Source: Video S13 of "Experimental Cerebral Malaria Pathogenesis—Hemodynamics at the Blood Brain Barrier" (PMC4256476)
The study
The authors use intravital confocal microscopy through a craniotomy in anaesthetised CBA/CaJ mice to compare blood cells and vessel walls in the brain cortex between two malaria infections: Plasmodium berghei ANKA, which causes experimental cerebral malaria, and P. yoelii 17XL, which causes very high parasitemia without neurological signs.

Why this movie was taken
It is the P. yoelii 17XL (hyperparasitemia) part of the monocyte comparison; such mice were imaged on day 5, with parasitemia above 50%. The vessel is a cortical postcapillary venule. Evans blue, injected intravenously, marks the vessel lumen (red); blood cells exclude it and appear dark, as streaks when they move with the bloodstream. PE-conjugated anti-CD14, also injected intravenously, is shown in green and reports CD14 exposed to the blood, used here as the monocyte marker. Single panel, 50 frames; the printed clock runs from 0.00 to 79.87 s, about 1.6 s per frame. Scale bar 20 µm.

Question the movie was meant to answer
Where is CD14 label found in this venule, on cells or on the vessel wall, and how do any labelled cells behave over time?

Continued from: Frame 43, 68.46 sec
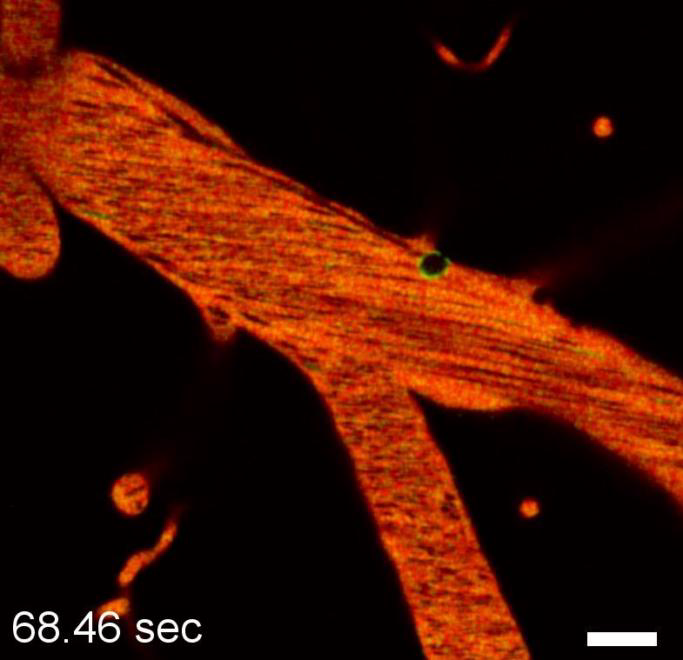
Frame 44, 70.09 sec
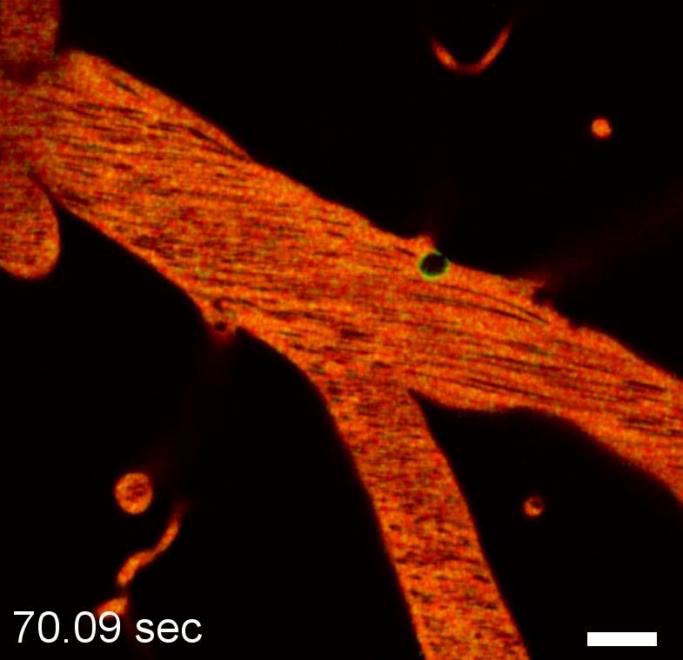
The train of unlabelled blood cells, probably mostly red cells, has largely washed out of the wall layer beside the monocyte. The nearly continuous strands of 68.46 s have given way to dye from the small side-vessel mouth onward, while short dark streaks persist nearer the trunk's wider end. Clearing first at the mouth fits a brief pulse of cells released from the side vessel and carried toward that end, which further supports, without proving, the inferred drainage direction.

At the opposite side-vessel opening, the 6 µm dark profile is replaced by a smaller one, about 4 µm, deeper in the mouth. This favours successive slow cells over one captured cell, though a change in the cell's orientation is possible. One round capillary profile again has a dark centre, so cells still pass there.

The CD14-labelled monocyte stays arrested and round at 70.1 s, unmoved by the pulse's passage. The faint CD14 streak some 50 µm away has gone, as expected for material in transit, and the endothelium shows no continuous label.

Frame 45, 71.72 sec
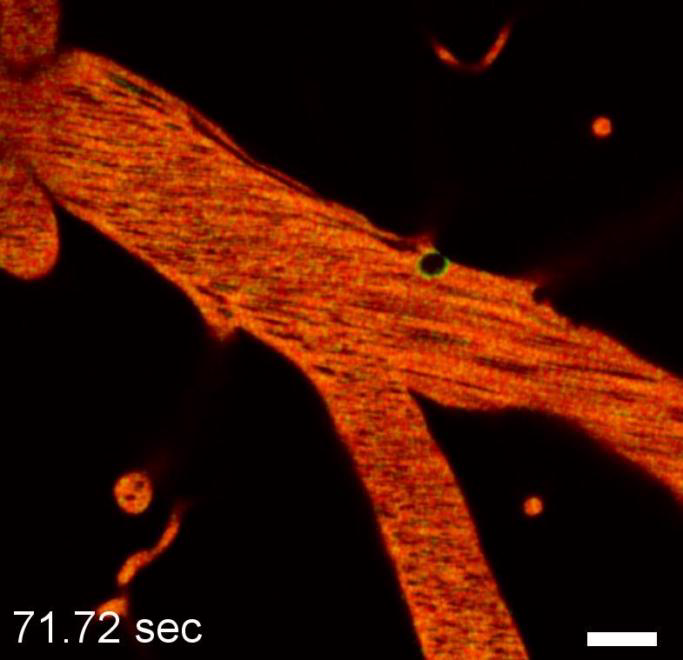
The small side vessel beside the arrested monocyte is releasing another train of unlabelled blood cells, probably red cells. Dark strands again run from its mouth along the trunk wall for about 75 µm toward the wider end, where dye filled most of this layer at 70.09 s. The clearing then was therefore a gap in an intermittent supply, and its return strengthens the inferred drainage direction. A thin dye-filled layer separates much of the train from the endothelium, so these cells appear to be carried along rather than held.

At the opposite side-vessel opening, the deep dark profile has cleared, while a small profile and short streak now lie farther into the trunk, consistent with cells leaving that vessel too.

CD14 tints on two blood-cell streaks, one midstream and one almost 100 µm from the monocyte near its wall, are no stronger than background fluctuations and do not identify labelled cells. The monocyte remains arrested and round at 71.7 s, and the endothelium shows no continuous label.

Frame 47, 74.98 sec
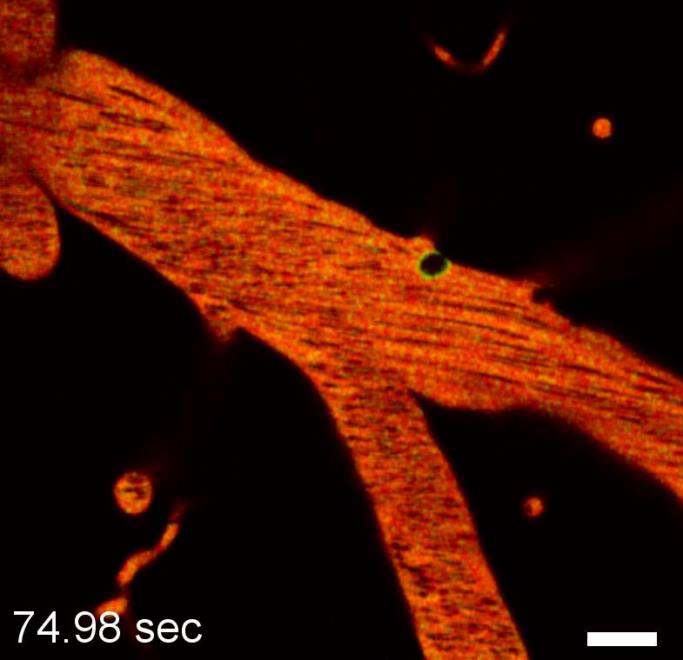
The train of unlabelled blood cells, probably red cells, released at 71.72 s has now drained out of the wall layer beside the arrested monocyte. At 73.35 s its dark strands still lay about 35–90 µm away toward the wider end, separated by a dye-filled gap from a last short streak at the small side-vessel mouth. By 74.98 s dye fills the layer from the mouth over roughly 85 µm, with dark streaks left only beyond. As after 68.46 s, clearing starts near the mouth, so the side vessel probably delivers cells in bursts separated by plasma, though single cells cannot be tracked.

The monocyte remains arrested and round at 75.0 s, so these cells passed without dislodging it, and none stayed on the wall downstream. Small dark profiles again occupy the opposite side-vessel mouth, and one narrow capillary profile newly contains a dark cell, consistent with continued transit. No clear new CD14 signal appears, and the endothelium remains without continuous label.

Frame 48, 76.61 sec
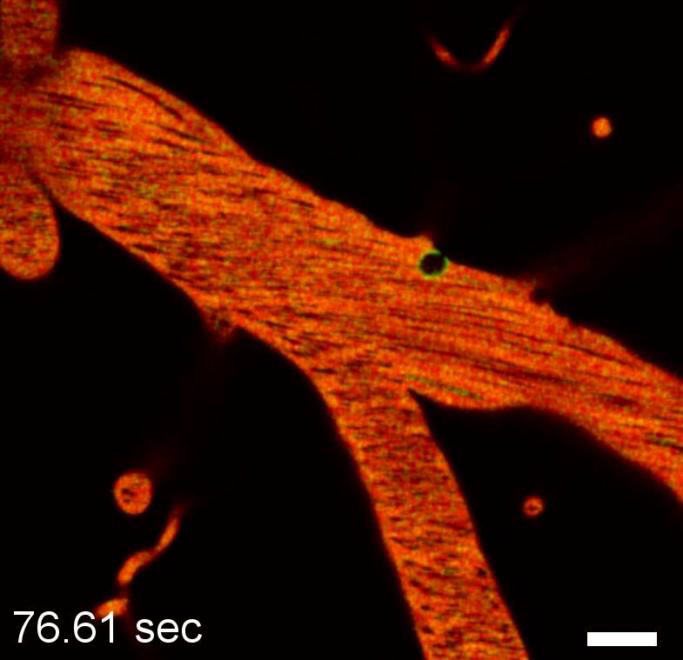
The arrested monocyte still keeps its place and round rim at 76.6 s, and no second CD14-labelled cell has joined it. The wall layer beside it stays largely dye-filled, with no new burst from the side vessel, so at this moment the cell sits in plasma-rich flow with few passing red cells touching it.

A faint CD14 streak about 19 µm long, absent at 74.98 s, now lies within a few micrometres of the wall in the narrower trunk limb, beside the fork with the branch. It runs parallel to the trunk's red-cell streaks rather than the branch's, so it may be a weakly labelled cell or fragment in the trunk stream. It is much weaker than the passing signals at 11.41 and 53.79 s, and a chance run of bright noise is not excluded. A fainter CD14 trace, about 7 µm long and some 60 µm away along the trunk, cannot be linked to it.

A round capillary profile now has a dark centre, fitting continued cell passage, and the endothelium remains without continuous CD14.

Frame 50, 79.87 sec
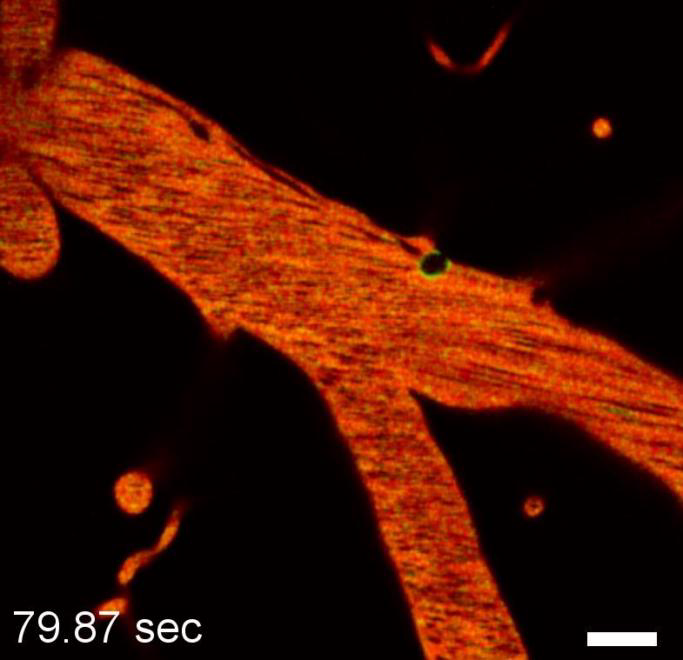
The small side vessel has released another train of unlabelled blood cells, probably red cells, after a dye-filled pause that lasted through 78.24 s. At 79.87 s a dark strand leaves its mouth and curved strands hug the wall about 35–70 µm away. Beyond them a compact CD14-negative cell, about 7 by 5 µm, lies almost 80 µm from the monocyte. It may be a slowed red cell or a rolling leukocyte; with the recording ending here, capture cannot be tested.

The faint CD14 streak at the junction was gone by 78.24 s, so nothing labelled stuck there.

The CD14-labelled cell ends the movie still round and unslipped after 79.9 s. In this plane, stable CD14 label therefore belongs to one arrested cell, presumably a monocyte, while other signals are transient and the endothelium shows no continuous label. Perfusion persists throughout, consistent with adhesion too sparse to obstruct this venule.

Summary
This cortical venule drains blood from a trunk and a large branch, with small side vessels probably adding cells near the wall. Slow near-wall flow lets leukocytes contact the endothelium, and adhesion must withstand the passing stream. One CD14-labelled cell, presumably a monocyte, was arrested beside a side-vessel mouth at 0.00 s and stayed there through 79.87 s, well past the 30 s used to define adherence in another brain-imaging study (PMC4102563). It remained round, with no slip beyond about 1 µm and no visible spreading or crawling. Blood-cell streaks changed beside it throughout, so the venule stayed perfused.

Other CD14 signals were brief, including a 20 µm streak at 53.79 s that was gone by 55.42 s. A CD14-negative cell paused near the branch junction from 50.53 to 52.16 s, then disappeared. Trains of unlabelled cells, probably red cells, extended along the wall from the mouth beside the monocyte at 13.04, 68.46, 71.72 and 79.87 s, with a shorter one at 50.53 s. Nearby capillaries kept exchanging cells. Evans blue showed no obvious leakage.

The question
Stable CD14 label is found on one adherent cell, not as a continuous lining of the venule wall. That cell stays arrested for all 79.9 s, as the frames at 0.00, 34.23, 53.79, 68.46 and 79.87 s show. Other label is transient, mostly streaks or flecks near the wall, fitting passing cells or fragments; the clearest are at 11.41, 53.79 and 55.42 s. Some weaker ones, such as that at 76.61 s, are close to background.

The movie answers clearly for this venule and plane, but only partly for P. yoelii infection generally. It shows one vessel, cannot exclude weak endothelial CD14 against the signal within the lumen, and does not confirm monocyte identity. In the study's companion P. berghei ANKA movie the same label outlines much of the venule wall several times brighter than the lumen; here no such line appears, though two vessels are not a statistical comparison.

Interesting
The side vessel beside the monocyte delivers unlabelled cells in bursts (clearest at 13.04, 68.46 and 71.72 s) that stay in a near-wall lane. This may reflect intermittent capillary flow and could change local shear. The bursts are clear; drainage toward the wider trunk is likely, because strands start at the mouth and clear from it, but unproven. Fast line scans with labelled red cells would test both.

The monocyte arrested at this mouth, apparently just upstream of the entering stream. Low shear or local ICAM-1/VCAM-1 might favour the site, but one cell makes this a guess. Mapping many arrest sites against flow and adhesion-molecule staining would test it.

Of the two CD14-negative wall indentations, the one farther from the monocyte filled with dye gradually, from about 40 s onward, and was nearly level with the wall by 68.46 s; the nearer one kept its notch. The glow of nearby out-of-focus side vessels dimmed over the same period, so slow focal drift explains this at least as well as an unlabelled leukocyte detaching. Repeated z-stacks with CD45 and endothelial labels would distinguish these.

